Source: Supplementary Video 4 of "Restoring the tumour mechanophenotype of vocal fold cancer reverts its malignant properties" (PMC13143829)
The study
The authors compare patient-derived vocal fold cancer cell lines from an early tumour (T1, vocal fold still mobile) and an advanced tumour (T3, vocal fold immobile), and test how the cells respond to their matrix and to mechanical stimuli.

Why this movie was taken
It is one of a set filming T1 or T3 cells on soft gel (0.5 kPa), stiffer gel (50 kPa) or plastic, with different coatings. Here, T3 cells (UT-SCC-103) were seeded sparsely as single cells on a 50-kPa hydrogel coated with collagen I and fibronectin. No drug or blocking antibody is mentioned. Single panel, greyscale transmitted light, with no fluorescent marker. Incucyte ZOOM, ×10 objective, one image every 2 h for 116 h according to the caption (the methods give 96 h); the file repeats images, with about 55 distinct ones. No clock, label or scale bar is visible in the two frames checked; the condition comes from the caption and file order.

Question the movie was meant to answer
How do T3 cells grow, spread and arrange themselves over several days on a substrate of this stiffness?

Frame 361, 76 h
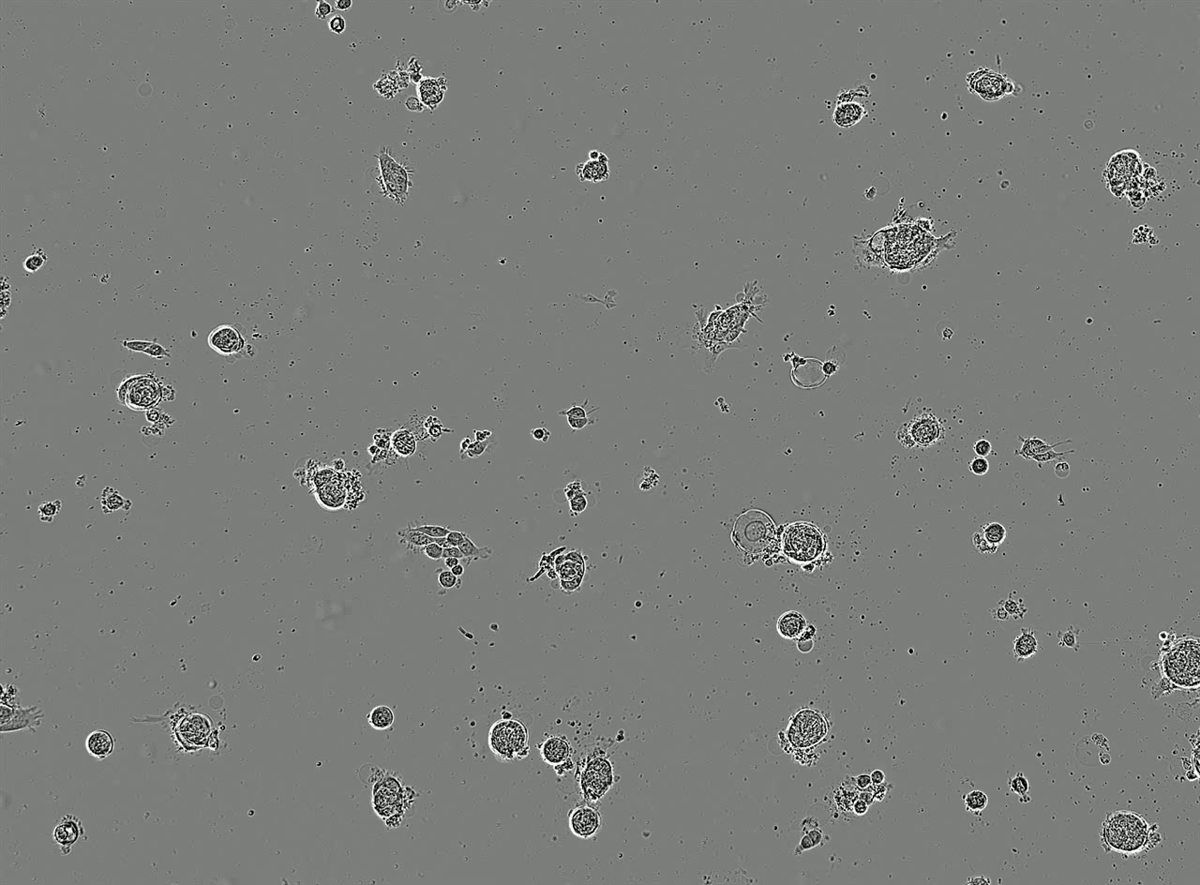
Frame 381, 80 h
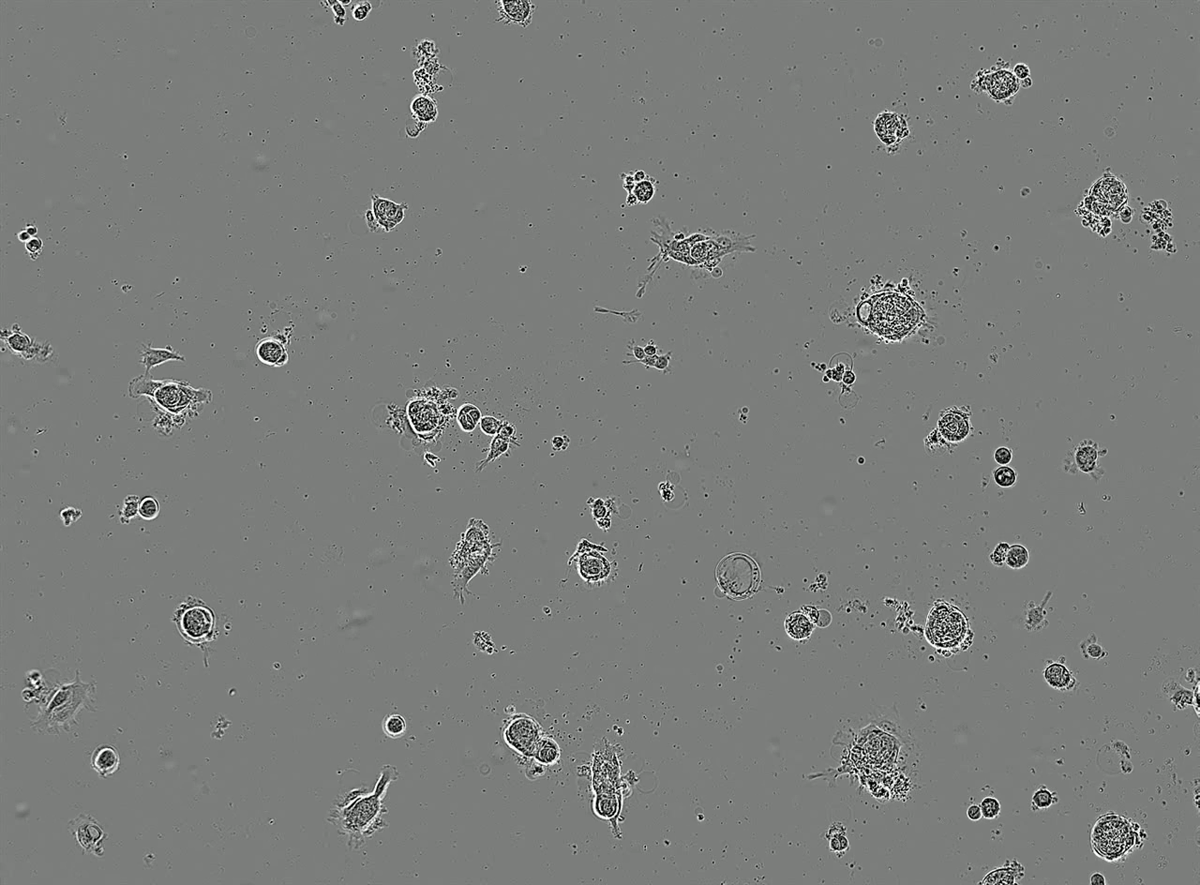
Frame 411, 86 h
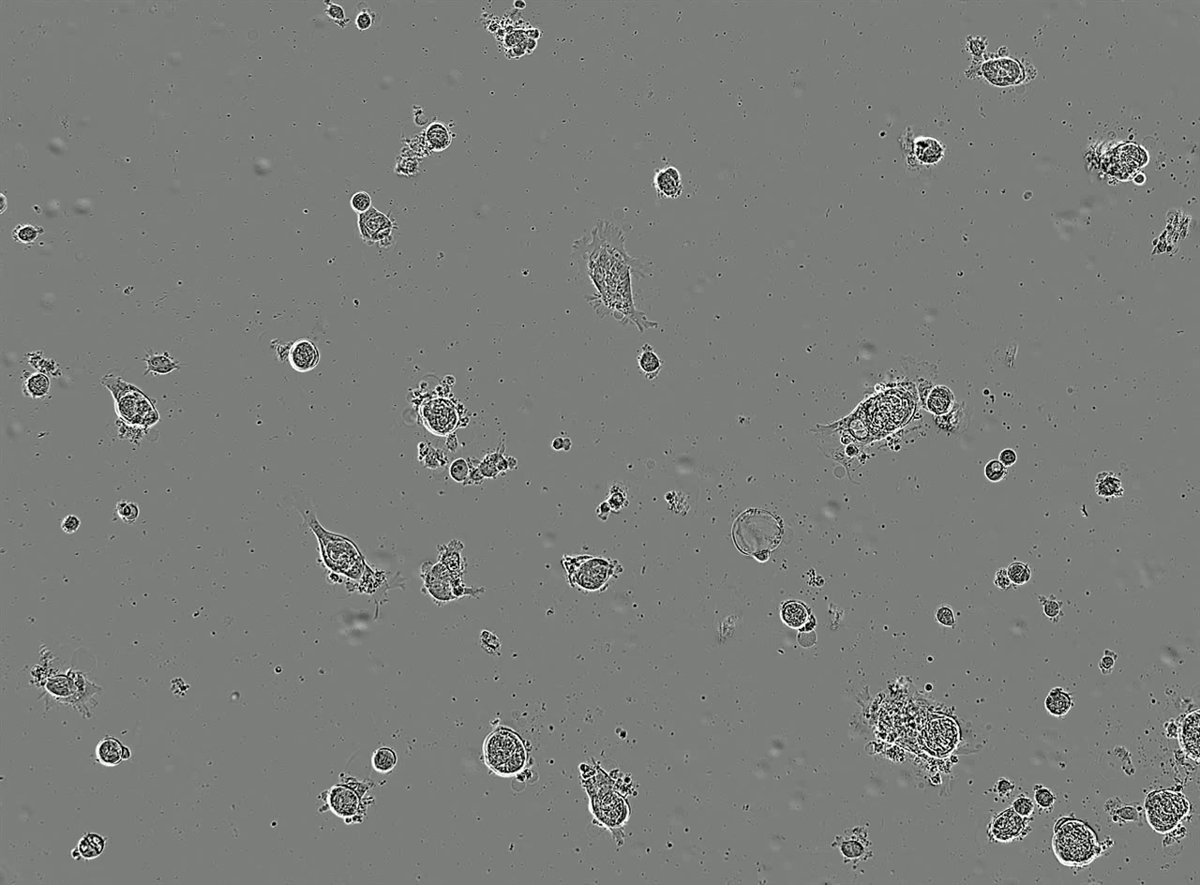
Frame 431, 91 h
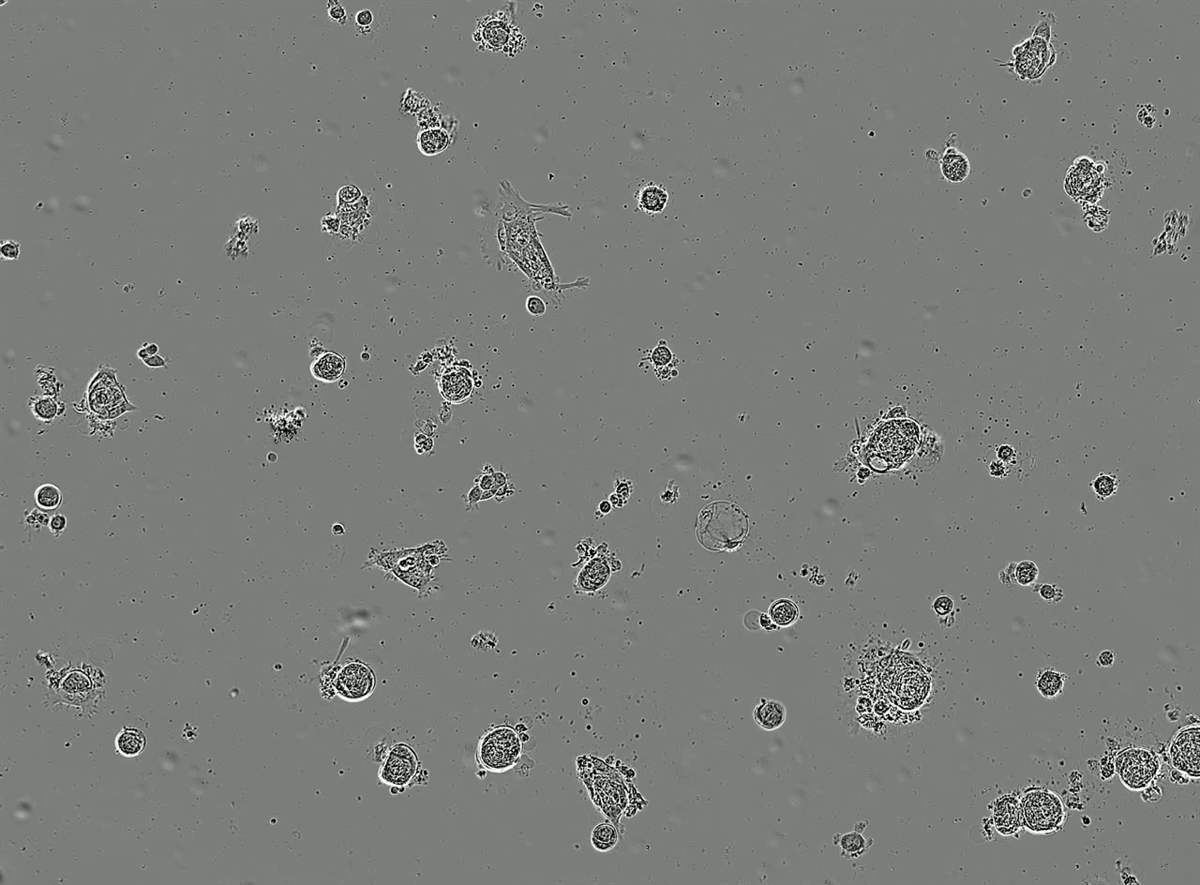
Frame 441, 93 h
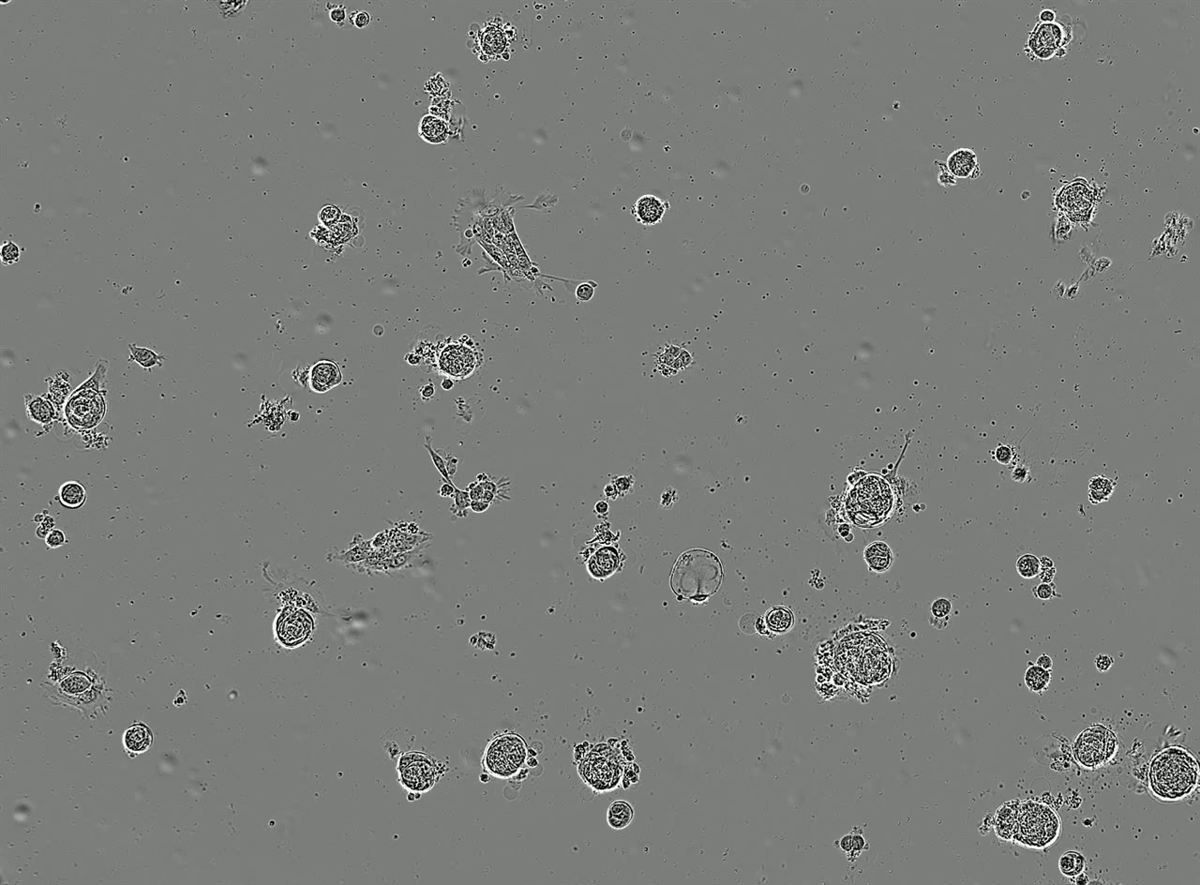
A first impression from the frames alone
The same aggregate repeatedly spreads and re-rounds, like an object near a wetting threshold. Seen: it is compact at 76 h, spread at 80 h and, by the notes, compact at 82 h. It is flat again by 84-89 h, rounder at 91-95 h, ragged and pointed at 97-99 h, fringed and wide at 101-103 h and polarised at 105 h. It is domed at 110 h, very flat at 112 h and a sharper oval at 116 h. Established: spreading of cell aggregates depends on cell-substrate adhesion versus cell-cell cohesion and cortical tension. Inference: repeated reversals without an imposed stimulus suggest slow contractility or adhesion cycles near the threshold, possibly kicked by each capture, rather than a drift to one state.

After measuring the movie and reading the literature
Merging tumour-cell clumps spread, then round up again
One clump of advanced throat-cancer cells on a stiff gel flattened, rounded up and flattened again once, but it was built from at least three clumps that fused in turn, and 36 other clump tracks showed no regular rhythm.

What cannot be tested comes first: a wetting threshold needs force, adhesion or height, or myosin inhibition, and this file has none. Only footprint and shape can be judged.

Advanced (T3) vocal fold cancer cells on a 50-kPa gel coated with collagen and fibronectin gather into compact clumps. The first reader saw one large clump alternate between flat and round.

The shape changes are real, but the object is not constant. Across the distinct images, clump B absorbs a small group of cells by frame 381, fuses with clump A at 401-421, takes in a small body at 471-491, fuses with clump C at 511-541, and touches another at 551. One reported reversal, between 80 and 82 h, seems to mix two clumps: B is spread in both images while A is compact.

Measured footprints leave one clear cycle in one lineage. After fusing with A, the clump shrinks from 8,839 to 6,342 pixels and rounds up by frame 451, then reaches 10,671 at 501. A second fall, at 551, depends on how a touching neighbour is cut away. Before its first join B was steady for seven images.

No cycle appears elsewhere. Of 36 merge-free tracks, 7 rise and return by at least 1.3-fold and 4 fall and return by as much, with no alternation. Joins do not generally kick spreading: the joint footprint fell at 3 of 3 joins in this lineage, and area fell more after 64 joins than in 478 cases without one, with the same sign on Matrigel. Temporary contacts may inflate that difference.

Some results go against a pure fusion account. Five of 13 footprint rises of 5% or more have no new contact, and at least 37% of the 451-501 rise is not added material. Clump A also extends and rounds before its fusion. Medium was changed every second day, and field jumps at 361/371 and 501-531 suggest handling near two spreading episodes, so "no imposed stimulus" is not safe.

The best-supported account is fusion, compaction after it, and irregular spreading and retraction. Contractility as the cause is inference.

The paper uses this movie for proliferation. It describes irregular, locally contractile wetting of T3 spheroids (Fig. 3) and shows rounded T3 clusters at 50 kPa (Fig. 2; Extended Data Fig. 3). Nothing read there follows a gel clump re-rounding or fusing. Extended Data Fig. 4 was not opened. What is left as new is a descriptive detail of low interest.

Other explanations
1. Object poised near a wetting threshold, with slow contractility or adhesion cycles (12%). For: one fall-and-rise in the lineage, part of it without added material; A extends at 341-351 and is rounder by 381; C is pointed at 461-471 and round at 491. Against: no alternation in 36 merge-free tracks; B steady over seven images. The decisive tests (force, myosin inhibition) cannot be run.
2. Capture kicks spreading (10%). For: timing in this one lineage; footprint at 541 (15,743) is about 9% above the A+B plus C sum (14,501). Against: joint footprint fell at 3 of 3 joins and area falls after joins in both tracked movies.
3. Handling or medium change (5%). For: medium changed every second day; large field jumps at 111/121, 231/241, 361/371 and 501/521-531, two near the 381 and 531 spreading. Against: no jump at 411-421 or 451-491; population median area ratio only 1.09 (381 to 391) and 1.07 (501 to 511). Actual change times are not given.
4. Focus or segmentation alone (3%). Outline, fringe and shape change together and four thresholds agree in direction.

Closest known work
Nearest opened: PMC13143829 (source). Same T3 line; irregular, locally contractile wetting of preformed spheroids on fibronectin. Left as new: one spread-round-spread sequence during serial fusion of self-assembled T3 clumps on a 50-kPa gel, a descriptive detail in one lineage.
PMC12442610 (opened, keyword passages only): breast cancer spheroid wetting and fluidity; the only keyword hits were about oscillation tests and indenter retraction, none about spheroids re-rounding or fusing.
PMC11285874 (abstract opening only): aggregates spreading on adhesive patterns on compliant substrates.
PMC11908352 (abstract opening only): active wetting and tissue fluidity in MCF10 DCIS.com cells.
PMC4607978 (abstract opening only): tumour clusters coalescing in 3D culture with measured rates.
Wider work on active wetting/dewetting and migrating aggregates is recalled from memory and was not found or tested here.

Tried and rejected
A bright-rim index for doming did not follow the visible state and was dropped. Loose segmentation joined neighbours and was replaced. The largest automatic area changes (up to 17-fold) are likely link or mask errors; steps outside 0.55-1.8 were excluded in the second test, which could also remove true sharp changes. Follow-the-largest-parent traces often jump to neighbours, so only B's quiet stretch was used. Masks of A and C include debris and vacuoles, so their shape was judged by eye. No period was fitted: one clear cycle.

